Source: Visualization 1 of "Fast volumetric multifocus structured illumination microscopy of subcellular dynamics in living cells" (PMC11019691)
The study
The authors build a multifocus structured illumination microscope (MF-SIM), which records seven focal planes on one camera at once, and use it to film structures inside living cultured cells.

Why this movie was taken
It is the live microtubule recording. Microtubules are labelled with EMTB-3XGFP, a transfected GFP-tagged microtubule-binding protein. The paper names NIH/3T3 cells for this label, but does not restate the cell line for the live recording. No drug treatment is mentioned. There is a single panel: a reconstructed maximum intensity projection seen in xy, in which colour gives depth, not different proteins (bar: 0 µm red-orange/yellow, through green, cyan and blue, to magenta/red at 1.8 µm). A piezo step between two seven-plane volumes gives 132 nm z-sampling. Raw exposure 20 ms; 30 frames, about 1.1 s apart; printed clock 0 to 32.248 s. Field about 25 × 25 × 1.8 µm; scale bar 4 µm.

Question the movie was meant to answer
What, if anything, do individual microtubules do over about half a minute, where in the cell and at what depths?

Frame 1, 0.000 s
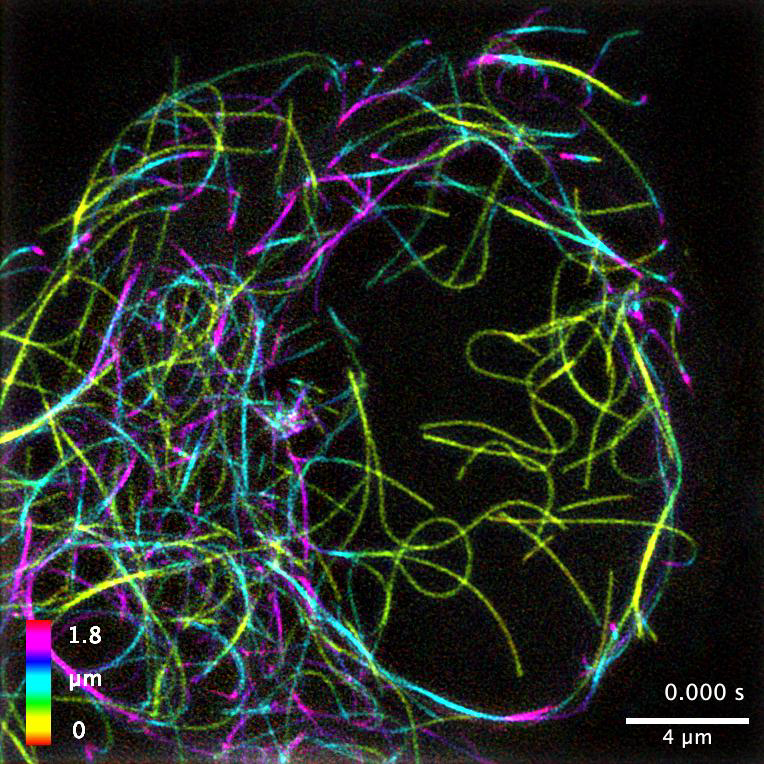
The system is the interphase microtubule network of a cultured cell, probably a fibroblast. Microtubules are hollow tubulin polymers that serve as tracks for kinesin and dynein. In other mammalian cells, many are anchored by their minus ends at the centrosome or Golgi, while the plus ends switch between growth and rapid shortening, often at a few tenths of a micrometre per second. Half a minute could therefore reveal micrometres of length change, as well as bending and sliding by motors. EMTB-3XGFP binds along the polymer wall, so it shows whole filaments without marking plus ends or polarity.

The network is now fully assembled, with no spindle visible. A large oval, probably the nucleus, excludes microtubules from most of the imaged depth; those crossing it lie almost entirely near the 0 µm face, many looped or hairpinned, which suggests forces bend them. Thicker tracks, probably bundles, skirt its edge and climb through the volume. Beside it, the cytoplasm holds a dense mesh at all depths, and a compact knot of short filaments at mid to upper depths could be the centrosome, though few filaments can be traced to it. Free ends over the oval are good places to watch for growth or shortening; elsewhere, an end may simply mark a filament leaving the 1.8 µm volume.

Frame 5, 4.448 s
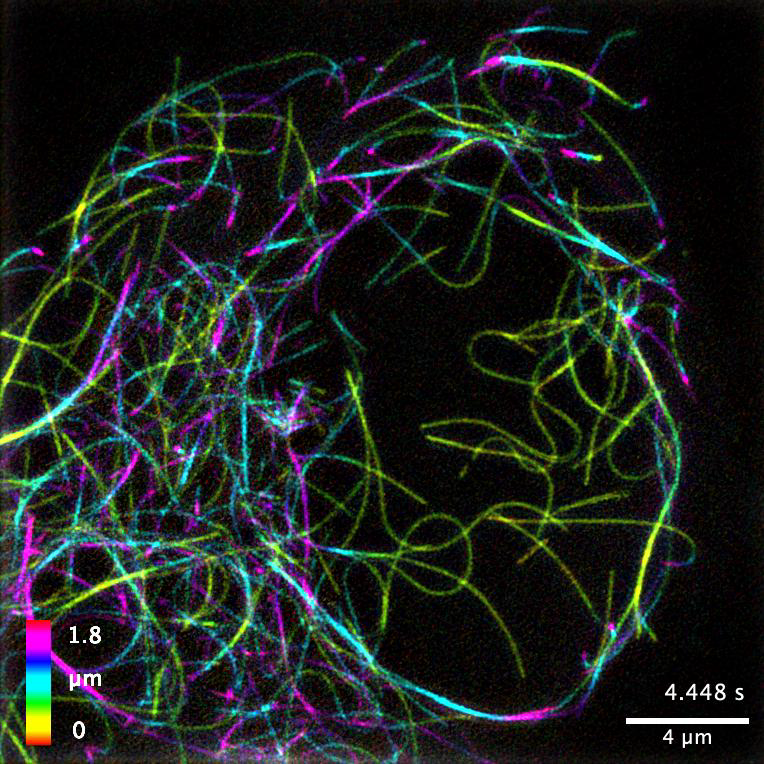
Individual microtubules are already sliding lengthwise over these 4.4 s, while clear growth or shortening is hard to find. Inside the hairpin near the upper nuclear edge, one filament's lower end pulls back about 0.5 µm from the bend as its opposite end emerges about 0.4 µm beyond the edge bundle. Nearly equal movement at both ends indicates a filament of constant length being hauled along, probably by motors. Near the far nuclear edge, another end withdraws about 0.4 µm, but its other end is hidden in the edge bundle. Most remaining ends shift by 0.3 µm or less.

The largest rearrangement is where tracks converge at the nuclear edge farthest from the dense mesh. There, filaments bend and shift sideways, new arcs appear at mid-depth, and the upper part of the edge bundle moves from near the 0 µm face toward mid-depth, mostly after 2.2 s. Nearby loops nearly keep their depth, so a focus drift of the whole cell is unlikely. Motors probably push or pull this cluster, although filaments entering the imaged volume could also account for some arcs.

Below the central loop, a short piece about 0.5 µm long loses its faint link to an arched filament by 2.2 s. Breakage would do this, but so would two overlapping filaments separating. The loops and hairpins themselves hold their curvature, so crosslinks, motors or crowding probably keep these stiff polymers bent.

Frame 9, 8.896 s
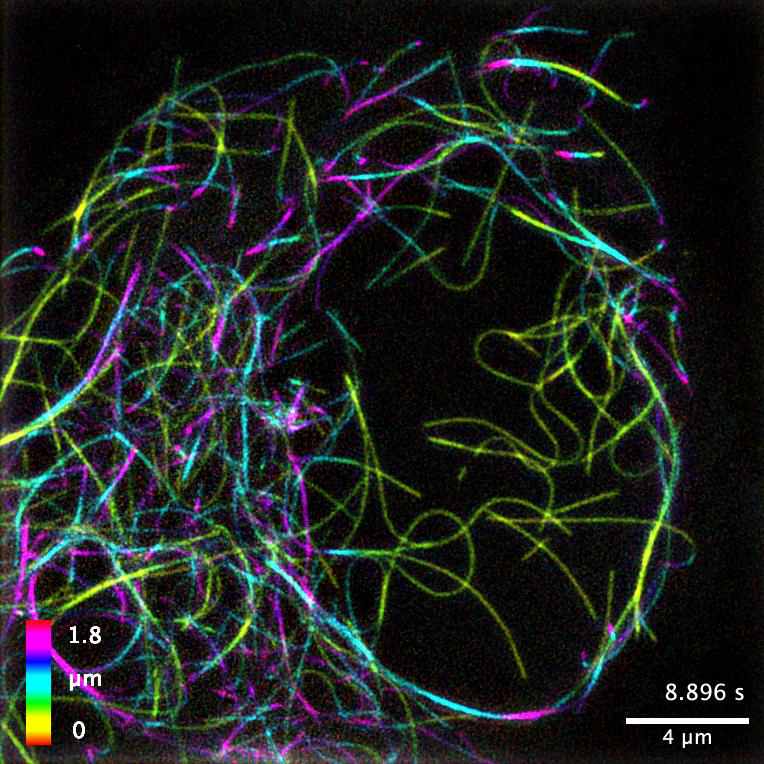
The network is still mostly bending and shifting, and the clearest rearrangement is now in the dense mesh beside the nucleus. A mid-depth track there bends up to meet a higher filament, forming a sharp corner that is distinct by 7.8 s, while a bundle just below it deepens from a shallow arch into an S-shaped wave. Such local buckling suggests compression, probably from motors or moving organelles acting on crosslinked, stiff filaments. Overlap of separate microtubules could also make the corner.

Along the upper nuclear edge, stretches of track that lay near the 0 µm face now lie at mid to upper depth, consistent with filaments being lifted or replaced in the projection.

The filament inside the upper hairpin finishes its slide: its lower end withdraws about another 0.35 µm as the opposite end advances about 0.3 µm beyond the edge bundle, and both have almost stopped by 7.8 s. Its length is therefore nearly unchanged. Loops over the nucleus keep their shape, one drifting about 0.2 µm toward the far edge. A few other free ends pull back by 0.2–0.3 µm with their opposite ends hidden, so shortening and sliding cannot be separated there. The compact knot stays put while its short filaments change orientation, which fits, but does not prove, a centrosome.

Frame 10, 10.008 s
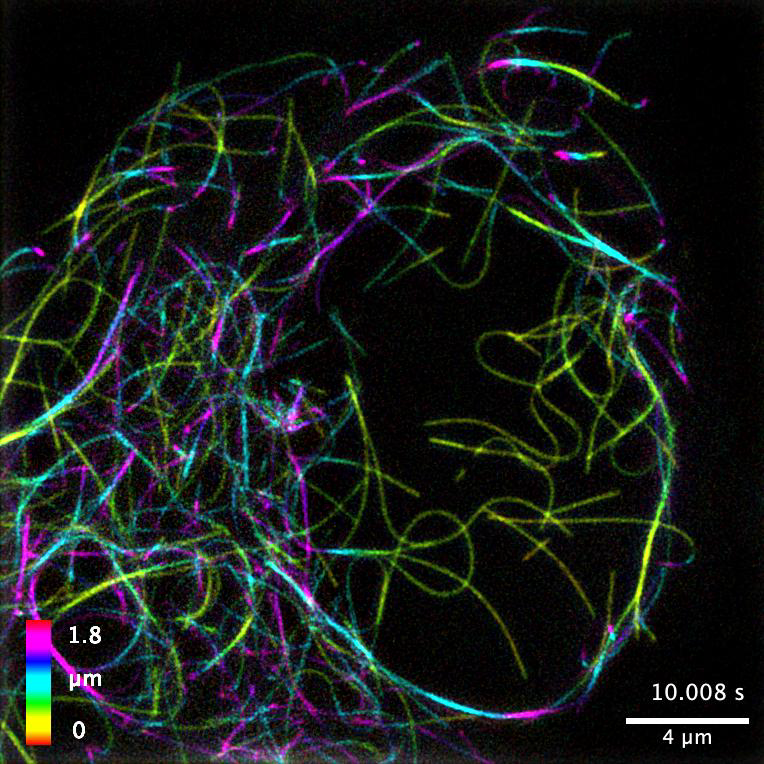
The network mostly holds its new shape over this 1.1 s, with small bending and sliding rather than turnover. In the dense mesh, the sharp corner and the S-shaped bundle both persist, while neighbouring filaments shift by about 0.1–0.2 µm. Bends lasting several frames suggest sustained load or crosslinking rather than brief thermal wobble, although the corner could still be two overlapping microtubules.

Beneath or above the nucleus, the loops keep their curvature, and the clearly isolated free ends stay nearly in place. Rapid shortening at typical rates would remove a few tenths of a micrometre in this time, so those ends are probably paused, growing slowly or stabilised, perhaps partly by EMTB itself.

A few separate stretches, including a filament over the lower nucleus, now read slightly closer to the 0 µm face. A slight focus shift could explain this, so it is weak evidence of active movement in depth.

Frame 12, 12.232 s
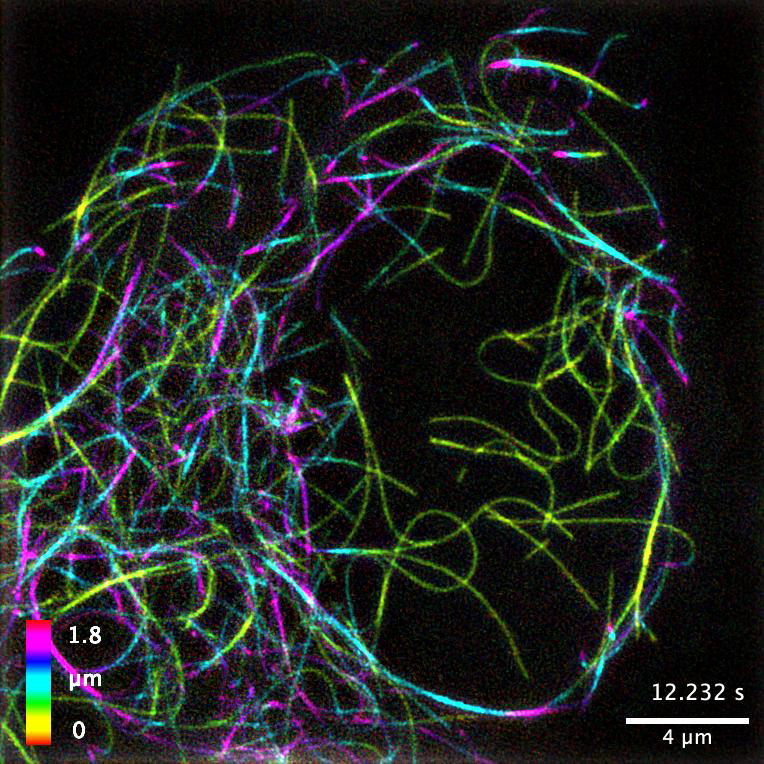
The network keeps bending and sliding with little visible length change. The clearest change is along the upper nuclear edge, where a stretch just past the bundle's apex goes from mid-depth to the upper part of the volume over both steps. Filaments over the nucleus also read slightly farther from the 0 µm face, but by far less, so a small focus shift explains only part of this. The bundle is probably still being lifted by motors or moving organelles, or a higher microtubule is sliding over it.

The filaments that read closer to 0 µm at 10.0 s have swung back, so that earlier shift was probably focus or measurement wobble rather than active movement.

In the dense mesh, the sharp corner and the S-shaped wave persist, and the wave's far arm shifts toward a hooked filament. An arched track can be followed into the compact knot, modest support for a centrosome. Most isolated ends over the nucleus move 0.2 µm or less, showing no rapid shortening.

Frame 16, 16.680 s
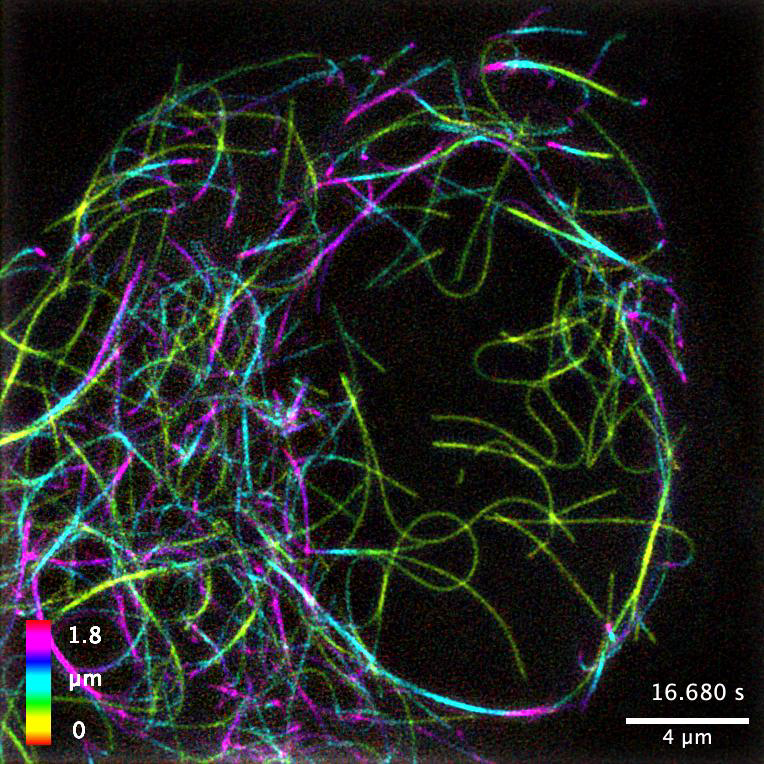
Two microtubules over the nucleus slide along their own axes, mostly after 14.5 s. Inside the hairpin near the upper nuclear edge, a filament's lower end advances about 0.5 µm toward the bend while its opposite end, beyond the edge bundle, draws back by nearly the same amount. Its length stays constant to within about 0.1 µm, so transport explains this better than tubulin addition. It reverses the direction of the same filament's earlier slide, as opposing motors or elastic recoil could do.

Beside the nuclear edge nearest the dense mesh, a shorter filament's tip advances about 0.7 µm while its rear end moves about 0.6 µm the same way along a thinner microtubule it had been lying against. It is also mainly sliding, and its tip tilts closer to the 0 µm face. A long filament over the lower nucleus shifts along its length too. The hairpin's own bend moves inward by about 0.4 µm, so pushing or pulling is local but affects several neighbours.

In the dense mesh, the S-shaped wave loses its far arm from about 14.5 s, leaving a straighter descending track. Released compression could explain this, as could separation of overlapping filaments. The sharp corner persists.

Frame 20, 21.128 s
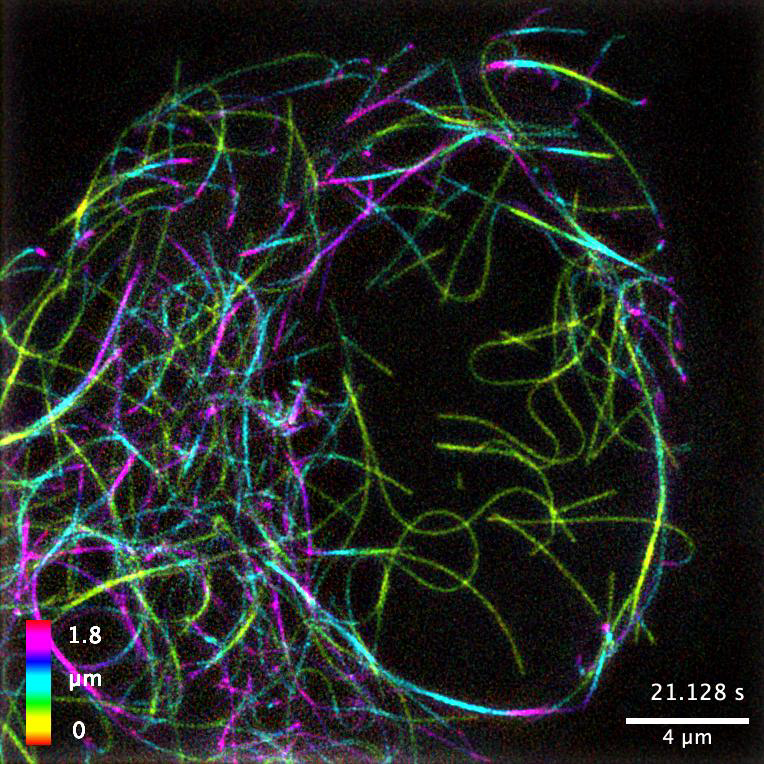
The microtubule inside the upper hairpin keeps sliding and is now the fastest individual filament over the nucleus. Its lower end advances about 0.9 µm, roughly 0.2 µm/s, crosses one limb of the hairpin near the bend and pokes just beyond it, while the bend itself moves only about 0.1 µm. The filament's opposite end withdraws a little farther and disappears into the edge bundle by 18.9 s. That continues the constant-length slide, although a little tubulin addition can no longer be excluded once that end is hidden. The hairpin looks pointed because the arriving tip overlaps it.

The filament beside the dense mesh slows: both its tip and its rear end move about 0.2–0.3 µm the same way, so its length again barely changes.

Outside the upper nuclear edge, an arc opens into a straighter mid-depth track as its rising limb fades, suggesting released bending or a limb leaving the volume. The bundle at the far nuclear edge shifts inward by about 0.2–0.3 µm, probably under lateral force.

In the dense mesh, the sharp corner still holds while neighbouring tracks rearrange. No isolated end over the nucleus shortens rapidly.

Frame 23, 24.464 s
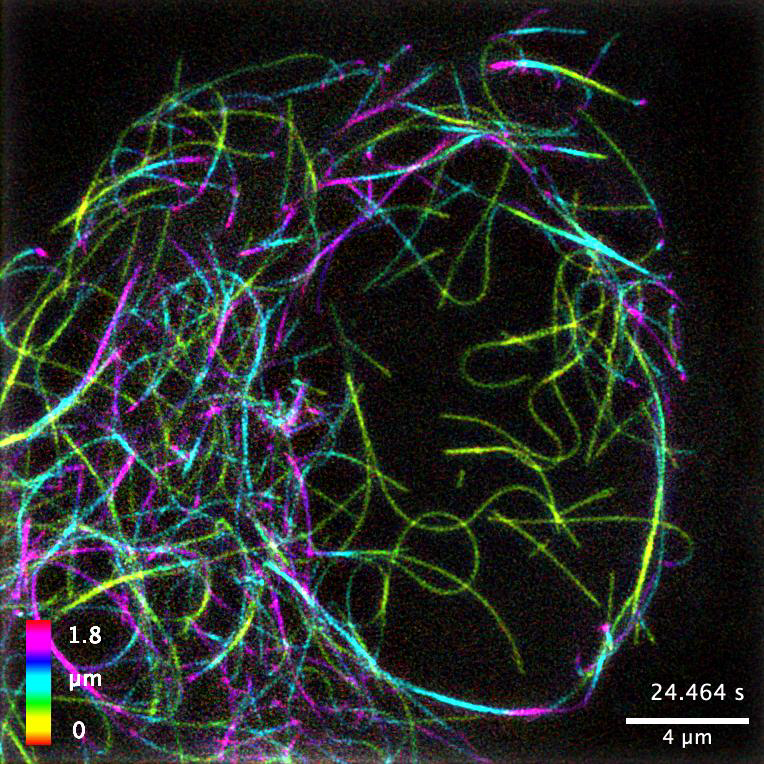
The two sliding microtubules over the nucleus now largely stop. The filament beside the dense mesh stays in place, while the one in the upper hairpin advances only about 0.2 µm more in 3.3 s, its tip still lying across the hairpin's limb. The driving force has probably been balanced, used up or released.

The central loop now begins to move. Its bend shifts about 0.3 µm away from the far nuclear edge, and the free end of its lower limb draws clear of a filament it had overlapped, moving the same way. The two free ends just below it draw back toward the far edge by roughly 0.1–0.3 µm. Neighbouring microtubules at the same depth thus move in opposite directions, which whole-cell drift cannot explain. Local pushing and pulling by motors is likely, although slight shortening could contribute at the free ends.

In the dense mesh, the sharp corner persists as surrounding filaments reshuffle, and the compact knot stays put. No isolated end shows clear, sustained rapid shortening.

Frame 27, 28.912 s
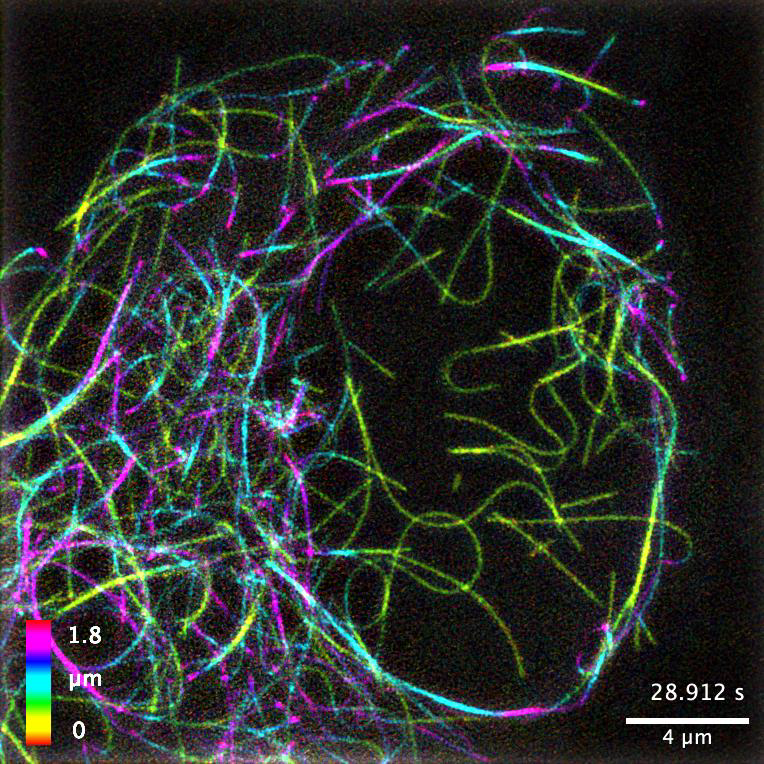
The strongest change over the nucleus is probably a microtubule being pulled or pushed, not turnover. Mostly after 26.7 s, the central loop's bend moves a further 0.6 µm or so away from the far nuclear edge, while the free end of its lower limb travels about 1 µm the same way. The upper limb lengthens roughly as much as the lower one shortens, so a filament of nearly constant length could be rolling its bend along. Motors or stored elastic energy could drive this; some end shortening remains possible.

At the far nuclear edge, part of the bundle bows outward by about 0.4–0.5 µm into a sharper bend, reversing its earlier inward shift, so the local load fluctuates.

The two microtubules that slid earlier stay nearly still, the one in the hairpin slipping back by about 0.15 µm. The free ends below the central loop creep slightly toward the far edge. In the dense mesh, an upper-depth track arches further, probably under compression, while the sharp corner persists.

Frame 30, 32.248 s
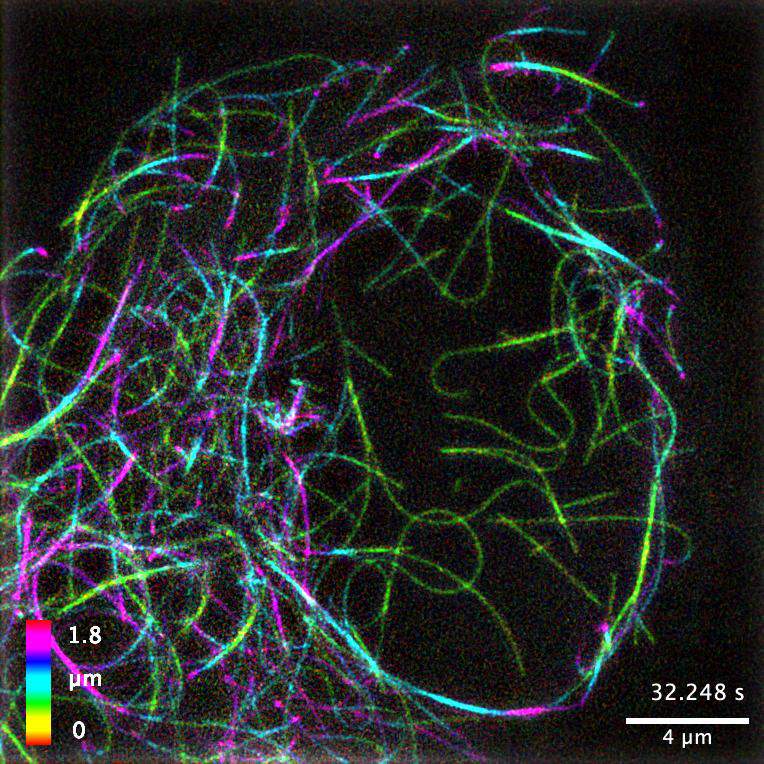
The looped microtubule over the nucleus is still being driven around its own bend. The bend moves about 0.4 µm farther from the far nuclear edge, while the lower free end travels about 1 µm the same way, leaving a short hook. A filament of constant length rolling its bend would move its end twice as far as the bend, so sliding accounts for most of this; a little end shortening could add the rest. Motor force and release of elastic energy both remain plausible.

At the far edge, the bundle's outward bow tightens into a more angular bend, suggesting its load persists. One free end below the central loop reverses, moving about 0.2 µm away from that edge. The two microtubules that slid earlier stay nearly still, and the sharp corner in the dense mesh holds.

Nearly all filaments near the 0 µm face read slightly higher after 31.1 s, so that is probably a focus shift. Over the whole half-minute, force-driven bending and lengthwise sliding dominate, with no clear growth and no rapid shortening.

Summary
Microtubules are stiff tubulin tubes that can grow or shrink at their ends, while motors and organelles move and bend them. In this interphase cell, they form a mesh beside the probable nucleus and bundles around its edge, while looped filaments cross it in a thin layer near the 0 µm face.

Bending and lengthwise sliding dominate. From 0 to 12.2 s, edge bundles rearrange in position and depth, and a sharp corner forms in the mesh by 7.8 s and persists. Inside the upper hairpin, one microtubule slides about 0.8 µm outward by 7.8 s, pauses, then slides back inward from 14.5 s at up to about 0.2 µm/s. A shorter filament beside the mesh slides nearly 1 µm between 12.2 and 21.1 s, with its two ends moving together. Between 24.5 and 32.2 s, the central loop's bend moves about 1 µm and its free end about 2 µm, while the far edge bundle develops an angular bend. Locally opposed movements rule out whole-cell drift. Motors and elastic recoil are likely drivers, but neither is visible.

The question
The movie answers this partly. It clearly shows individual microtubules bending and sliding, best over the nucleus near the 0 µm face (0–21.128 and 24.464–32.248 s). Edge bundles bend and change depth at mid to upper levels (0–12.2 s), although focus shifts and overlap weaken depth readings. No growth is established: the two largest tip advances are matched by movement of the opposite ends while those can be seen. Rapid shortening is not clearly shown. A few ends retreat slowly, but sliding or tilting out of the volume could explain them. The mesh is too dense to follow most filaments at any depth. EMTB lacks polarity information and may itself stabilise microtubules. Whether the 0 µm layer lies above or below the nucleus is not established.

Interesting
1. The filament in the upper hairpin slides out and back. While both ends are visible, its length holds to within about 0.1 µm, so I am confident in sliding but not its cause. In LLC-PK1 epithelial cells, bends under the nucleus form mainly by dynein-dependent lengthwise transport toward temporary pinning points, while myosin inhibition has no observable effect (PMC4790857). Opposing motors or recoil after release could reverse it here. Test with acute dynein or kinesin-1 inhibition.

2. The central loop's free end travels about twice as far as its bend, as expected for a constant-length filament rolling around its bend. I am moderately confident in sliding. Track bleached marks or speckles on labelled tubulin, not on EMTB: a GFP-tagged ensconsin microtubule-binding domain exchanges with a half-time of about 4 s (PMC3610906).

3. A piece about 0.5 µm long is faintly joined to an arch at 0–1.1 s, isolated from 2.2 s, and persists to the end. Breakage or severing is possible, but separating overlaps are equally plausible; confidence is low. Nearby, an end on the mesh side retreats steadily by about 1.2 µm over 32 s, and a short filament over the lower nucleus loses about 0.4 µm over roughly 20 s from its end near the 0 µm face. Both are far slower than the 0.2–0.3 µm/s shortening reported in LLC-PK1 cells (PMC3610906). Deeper imaging with an EB3 plus-end marker, low-expression labelled tubulin, and katanin or spastin depletion would separate slow depolymerisation, sliding and severing.

